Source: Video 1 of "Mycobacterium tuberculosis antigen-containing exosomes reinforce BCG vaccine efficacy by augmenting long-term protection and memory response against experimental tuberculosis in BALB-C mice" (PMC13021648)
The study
The authors immunize mice with exosomes carrying Mycobacterium tuberculosis antigens, alone or as a booster to BCG, challenge them with aerosolized M. tuberculosis H37Rv, and test immune responses and bacterial load.

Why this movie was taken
It shows live spleen cells in culture from the control group, described as unimmunized mice, for comparison with a second video of cells from mice given BCG and boosted with exosomes from infected macrophages. The caption speaks of infected macrophages, but how and when the control cells were infected, or whether antigen was added, is not clear. Single panel, greyscale transmitted light, no fluorescent marker, 20X lens, EVOS M7000. On-screen text reads "Control"; early arrows label a small round cell "T cell" and a larger granular cell "Macrophage", and a drawn black box marks a region at the top. About 5 min of recording is compressed into 30 s; no clock or scale bar.

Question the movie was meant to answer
Do the T cells and macrophages in this culture interact, and does the appearance of the macrophages change during the recording?

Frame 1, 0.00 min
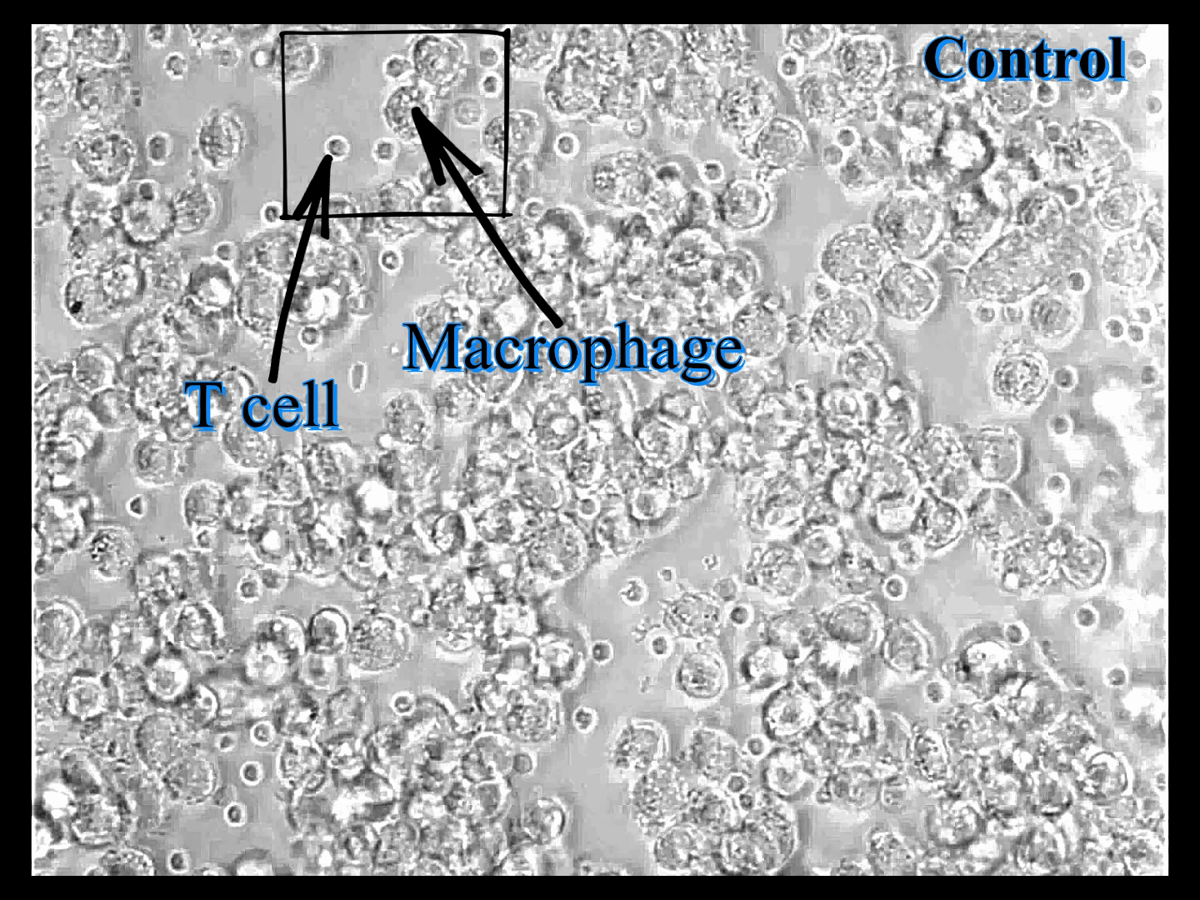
This culture brings together the two partners on which immunity to M. tuberculosis depends. Macrophages house the bacterium and display its peptides on MHC molecules, while T cells crawl over them and test those peptides with their receptors. In other work, a T cell that finds its match stops, forms a synapse and releases IFN-γ, which arms the macrophage, or it kills the cell outright. Immunization expands the matching T cells. In unimmunized mice they are very rare, so brief, uncommitted scanning would be expected here, and five minutes can show contact and shape change but hardly the outcome of activation.

At the start, the large granular cells that the authors call macrophages are mostly rounded, with intact outlines and few spread edges, and many are packed into clumps. Their granularity probably reflects vesicles and phagosomes; bacteria cannot be resolved. The small, smooth, round cells have the size of resting lymphocytes, though B cells would look alike without a marker. Many lie free between clumps, including the arrowed T cell, which sits apart from the arrowed macrophage. Another small cell in the box already lies against a large cell, but one frame cannot distinguish binding from crowding. A ragged granular cell below the centre carries thin, irregular strands on one side; it may be deteriorating, or it may be a macrophage with membrane arms.

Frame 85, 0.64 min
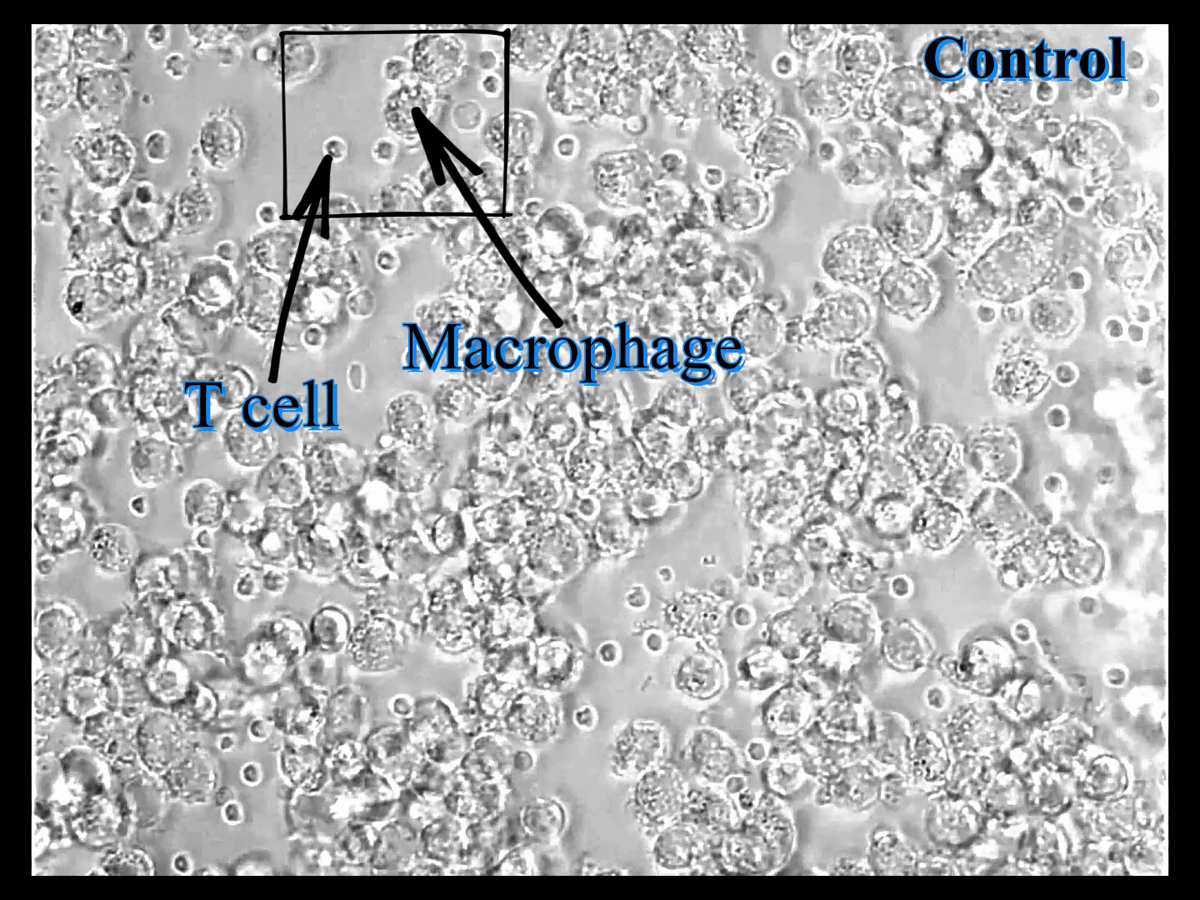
The T cells and macrophages remain neighbours without any visible new engagement. The arrowed T cell is still round and almost exactly where it was, separate from the arrowed macrophage. T cells crawling through lymph nodes average more than 10 µm per minute [PMC4865483], which would carry them about a cell diameter in this time, so this cell is not visibly searching. Such cells are probably resting lymphocytes lacking antigen or chemokine cues, or a surface they can grip. The small cell in the box has kept its contact with the large cell, but with neither cell flattening or polarizing, this may be passive adhesion. One exception lies in the clump beside the box: a small cell half hidden at a macrophage's margin slides outward by about half its diameter, rolling or crawling off without a tail.

Most macrophages keep their rounded, granular form. A pale, nearly empty ring in the box looks like a cell that has lost its contents, as a lysed red or white cell would. However, it was already pale and the same width within the first seconds, which are poorly resolved, so no emptying is seen here and no T cell visibly attacked it.

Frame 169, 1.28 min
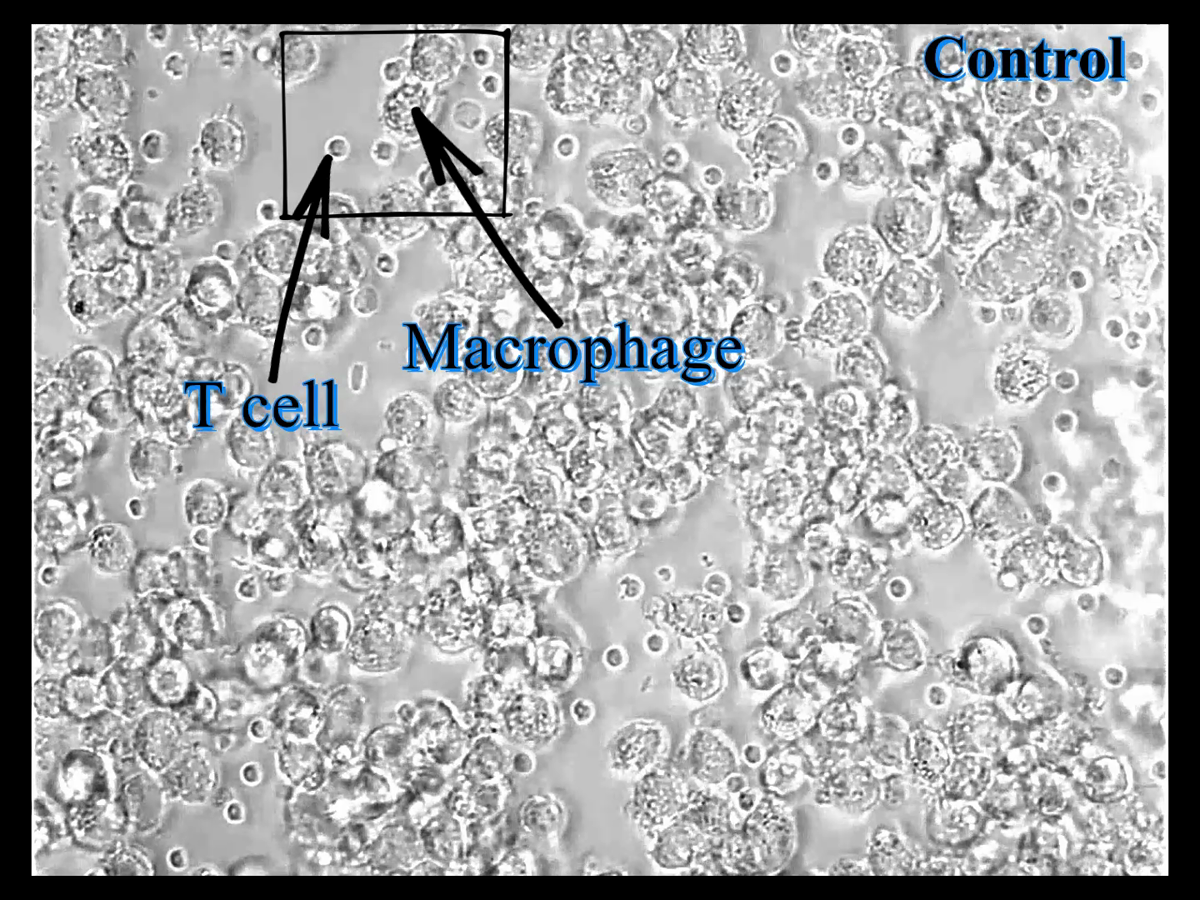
The culture stays quiet: no T cell visibly engages a macrophage in this interval. The arrowed T cell moves only a small fraction of its diameter, remains round and grows no leading edge or trailing tail, so the shift is better explained by slight drift than by crawling. The small cell in the box still touches its large neighbour after more than a minute. That duration alone does not indicate antigen recognition, because loosely adherent, immobile cells can stay together just as long, and neither cell spreads along the contact.

The macrophages also keep their granular bodies and mostly rounded outlines. Small differences in texture and edge, including on the arrowed cell, are too slight to establish ruffling or activation. The pale cell in the box keeps its size and a continuous rim, with faint texture inside, so it is not visibly swelling or breaking up. It may be an already emptied ghost or a thin, low-contrast cell, which weakens the idea of ongoing lysis.

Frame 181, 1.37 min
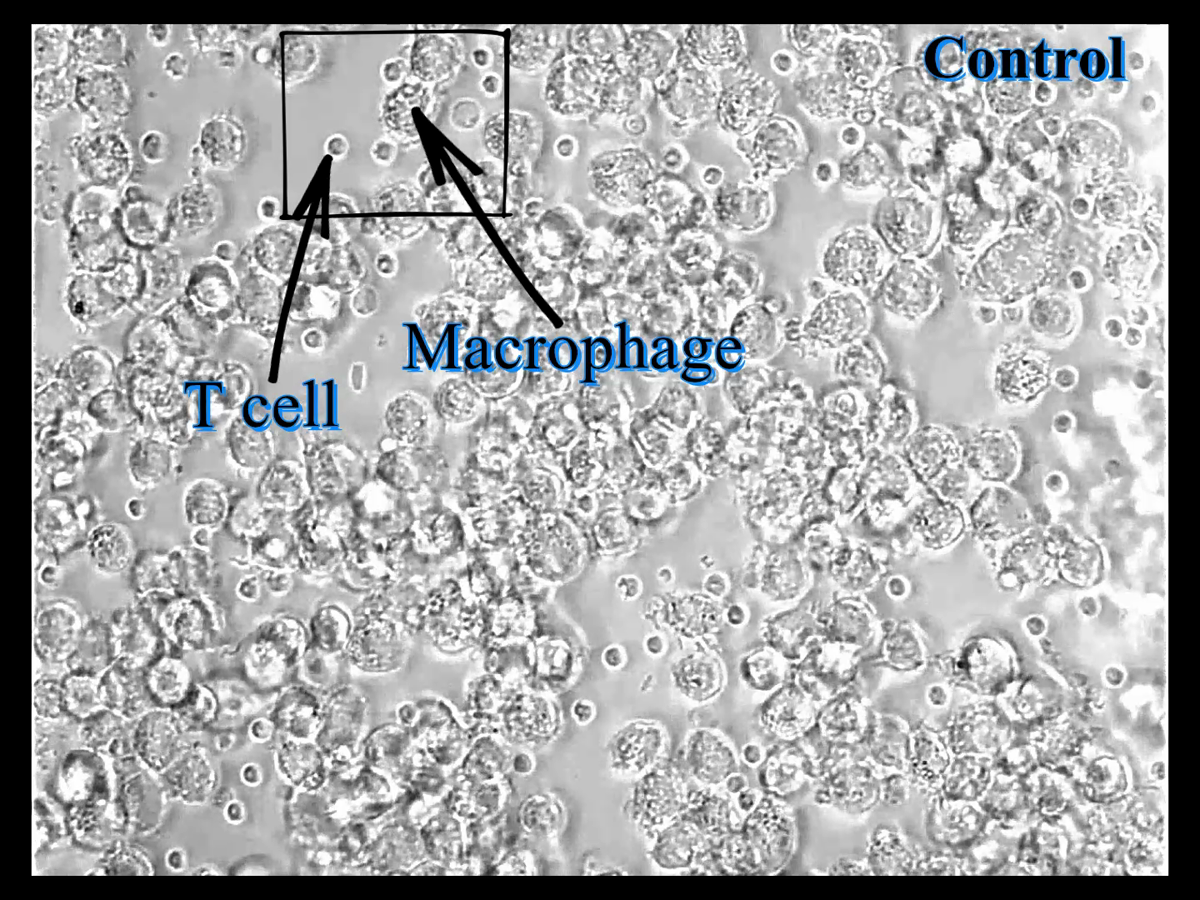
The culture does not visibly change over these roughly five seconds: the arrowed T cell stays round and apart from the arrowed macrophage, and the small cell in the box keeps its existing contact. This says little about T-cell searching, because even a lymphocyte crawling at about 10 µm per minute would advance less than 1 µm. Early receptor signalling, such as a calcium rise, can begin within seconds of contact, but without a reporter it would be invisible here.

The macrophages hold their outlines, with no new protrusion or bleb. Vesicles carried along microtubules can move a micrometre or so per second, so granule traffic could in principle show on this timescale. However, the slight changes in granular texture, including in an isolated macrophage with a small round cell close beside it, are no larger than frame-to-frame flicker. The pale cell in the box also keeps its rim, again giving no sign of ongoing lysis.

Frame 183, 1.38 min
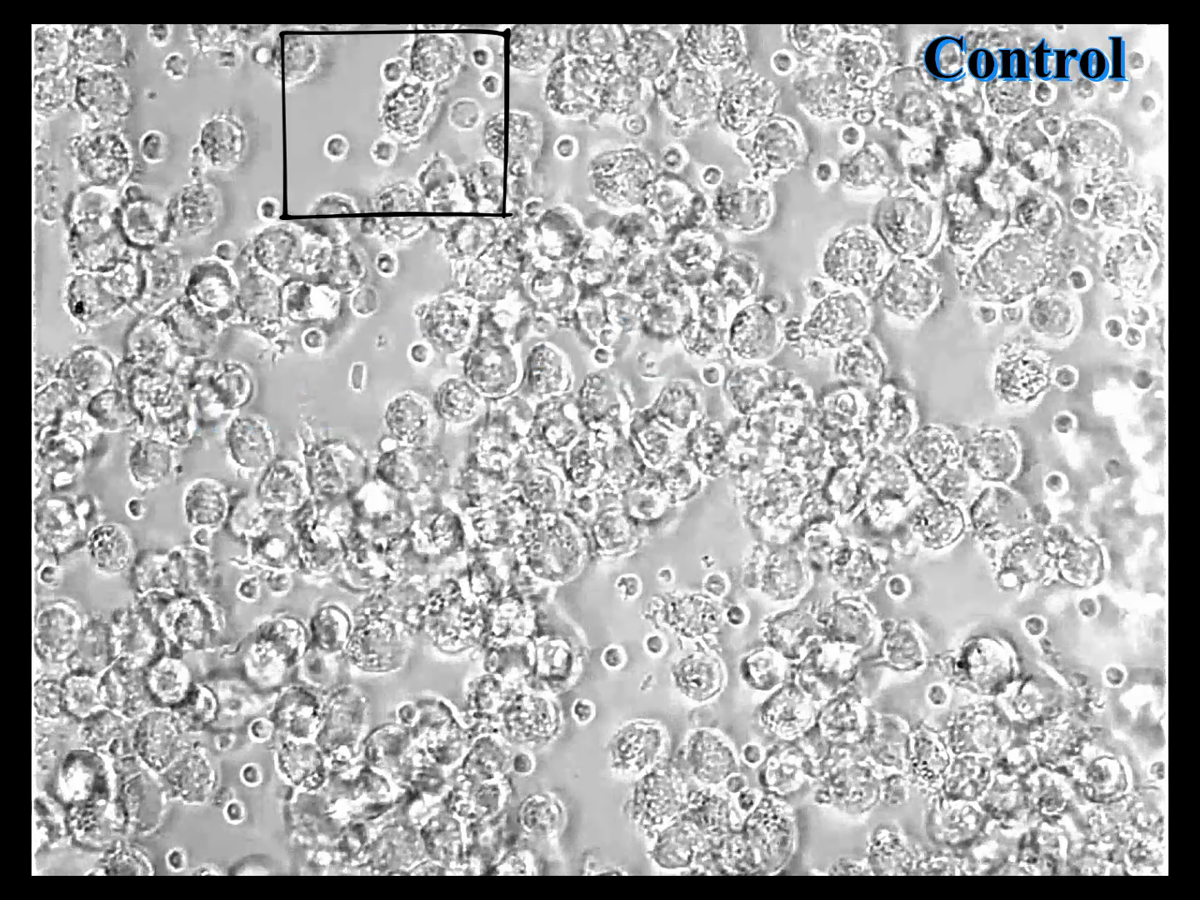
The cells do not visibly change in this fraction of a second. The labels disappear, uncovering cells that were already there. The arrowed T cell can now be seen as round all the way around, with clear medium on every side, and no hidden tail or thin process tethers it to a macrophage. This supports the earlier reading of a resting, unpolarized lymphocyte.

The arrowed macrophage proves to be a whole, oval, densely granular cell, with several clear, vacuole-like spots near one end. A narrow, pale, granular fringe borders its lower end and the side away from the T cell. This could be a thin skirt of membrane or its edge out of focus, but it does not reach toward the T cell. A different small round cell lies just beside its lower end, but without flattening or a broad shared edge, this is proximity and not evidence of a synapse.

The uncovered clump holds more rounded macrophages, including one at the lower edge of the box that tapers to a short point. It could be putting out a protrusion or simply be deformed by packing, and a single view cannot show which.

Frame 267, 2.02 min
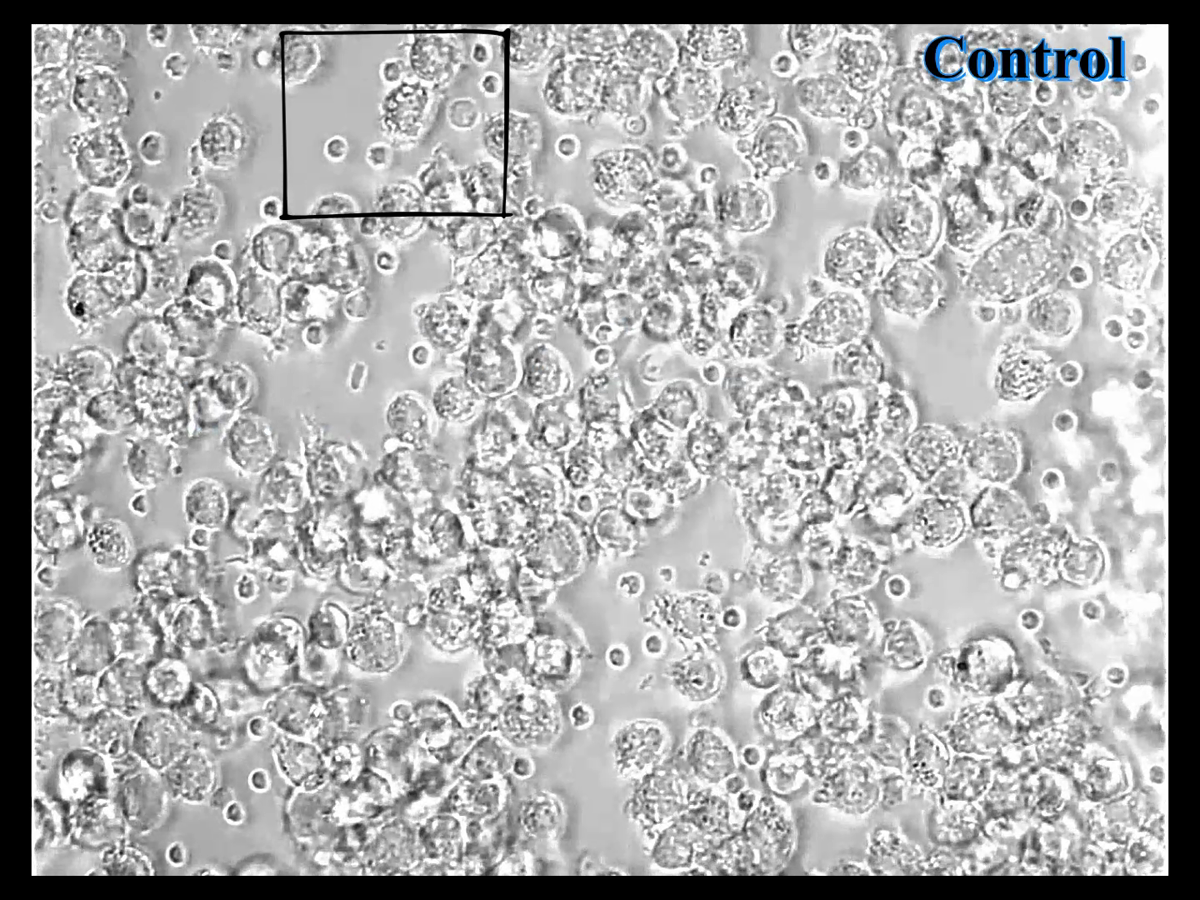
One macrophage now shows its surface remodelling, while the T cells remain uncommitted. At the lower box edge, the macrophage that already tapered to a short point has pushed that tip outward by nearly half a lymphocyte diameter, as a slanted, thin projection. Actin-driven ruffles and spikes can form within tens of seconds, and macrophages ruffle constitutively, more so when activated [PMC8375126]. So this is probably membrane activity, though a cell tilting in the clump could contribute, and it does not show activation. No T cell is seen provoking it. An isolated macrophage outside the box has at most a slightly more uneven margin on one side.

The small cell below the oval granular macrophage shifts by roughly a third of its diameter, slightly away from it, while a neighbouring small cell stays put. This is therefore not shared drift, but random motion of a loosely attached cell would suffice, since it stays round and tailless. The boxed contact and the pale cell persist unchanged.

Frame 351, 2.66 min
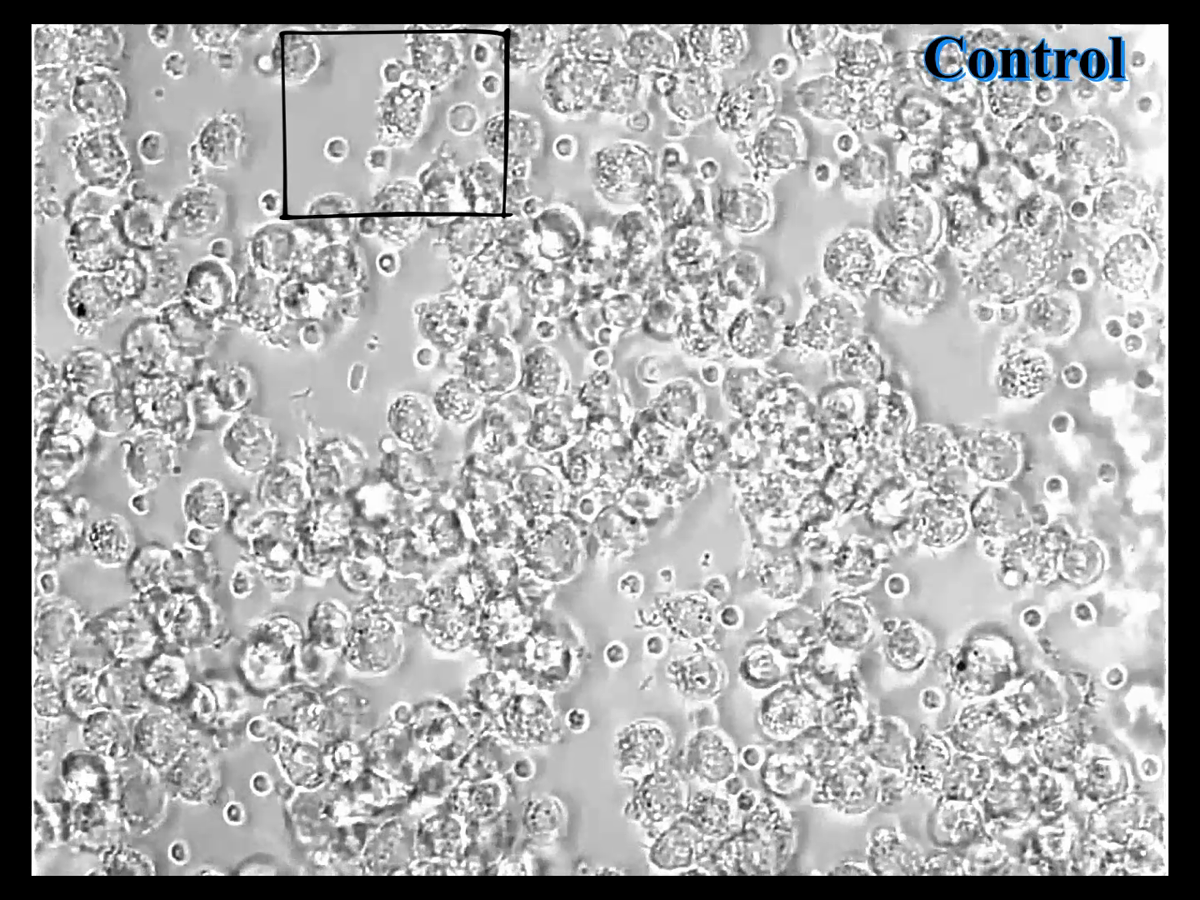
The macrophages extend further processes without spreading or moving off. The one at the lower edge of the box keeps its projection, which thins into a slender spike around 2.5 min and looks fainter now. Having lasted more than a minute, it is better explained as a real protrusion than as a passing ruffle. The ragged granular cell below the centre goes further: its loose strands have organized into a distinct, hooked arm about as long as a lymphocyte is wide. A deteriorating cell would hardly assemble one, so it is probably a living macrophage. The isolated macrophage outside the box carries small knobs on one side, which could be ruffles or small blebs. None of this by itself shows activation.

The T cells take no visible part. The small boxed cell still touches its large partner without flattening, a small ring, either a bleb or a cell previously hidden, has emerged between it and the oval macrophage, and the arrowed T cell stays round and in place. None of these processes has visibly met a lymphocyte, so the surface activity probably does not depend on T-cell recognition.

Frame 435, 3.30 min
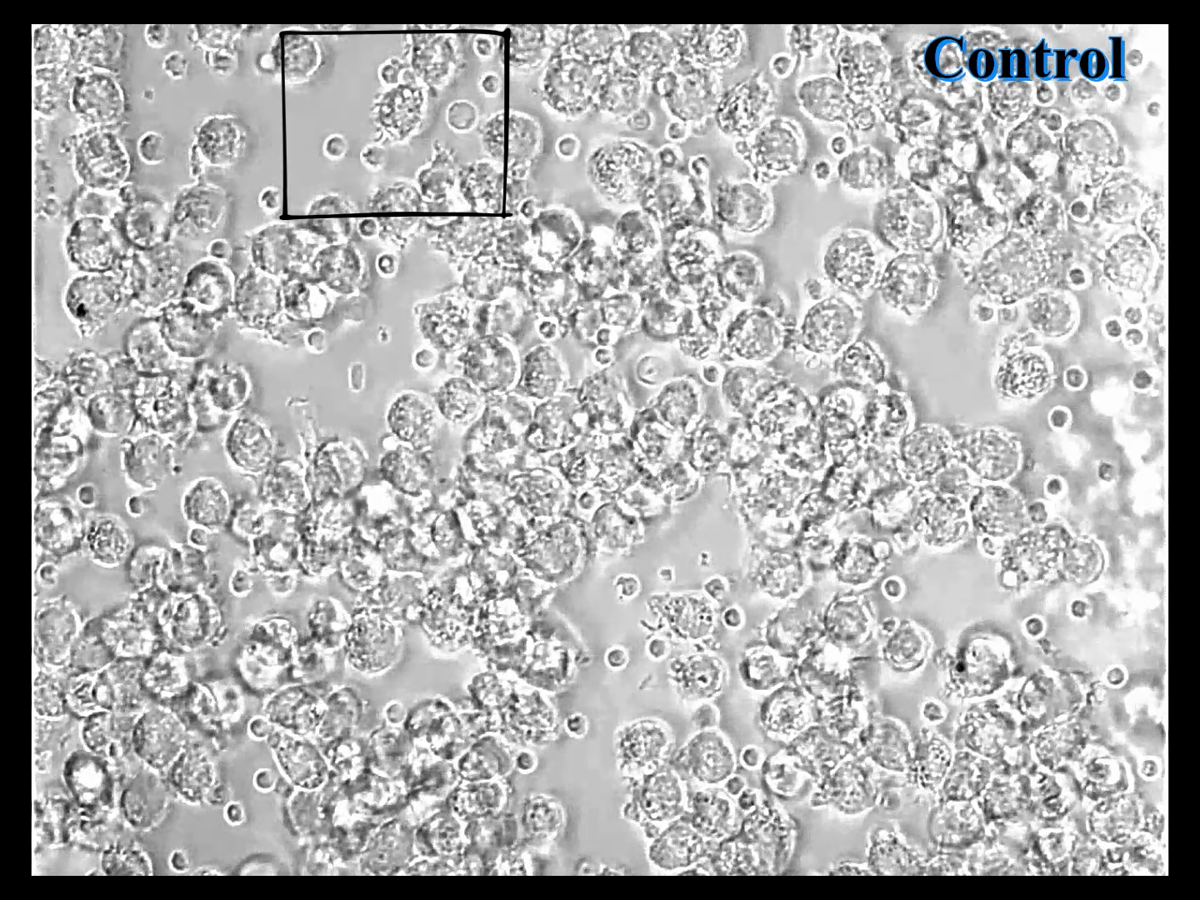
The oval macrophage now reaches toward a lymphocyte-like cell. From about 2.8 min, its lower end sends out thin, forked processes across the narrow gap to the small cell below it, and at 3.3 min a tip appears to meet that cell's rim. Macrophages elsewhere continually extend and retract such filopodia as they probe their surroundings [PMC5938291], so this is probably probing. The small cell neither flattens nor spreads, and overlap in depth could mimic touch, so a synapse is not shown.

Other macrophages also work their surfaces. The projection at the lower box edge persists and now ends in several spikes. The ragged cell's hooked arm has swung outward and still touches nothing. The isolated macrophage outside the box has lost most of its knobs and has a smoother, rounder rim, as retracting ruffles or blebs would leave it.

In a clump below the box, a loose strand that came into view in the medium floats beyond a macrophage's faint processes. It changes shape and tilt, but no capture is visible, and it cannot be identified as a bacterium.

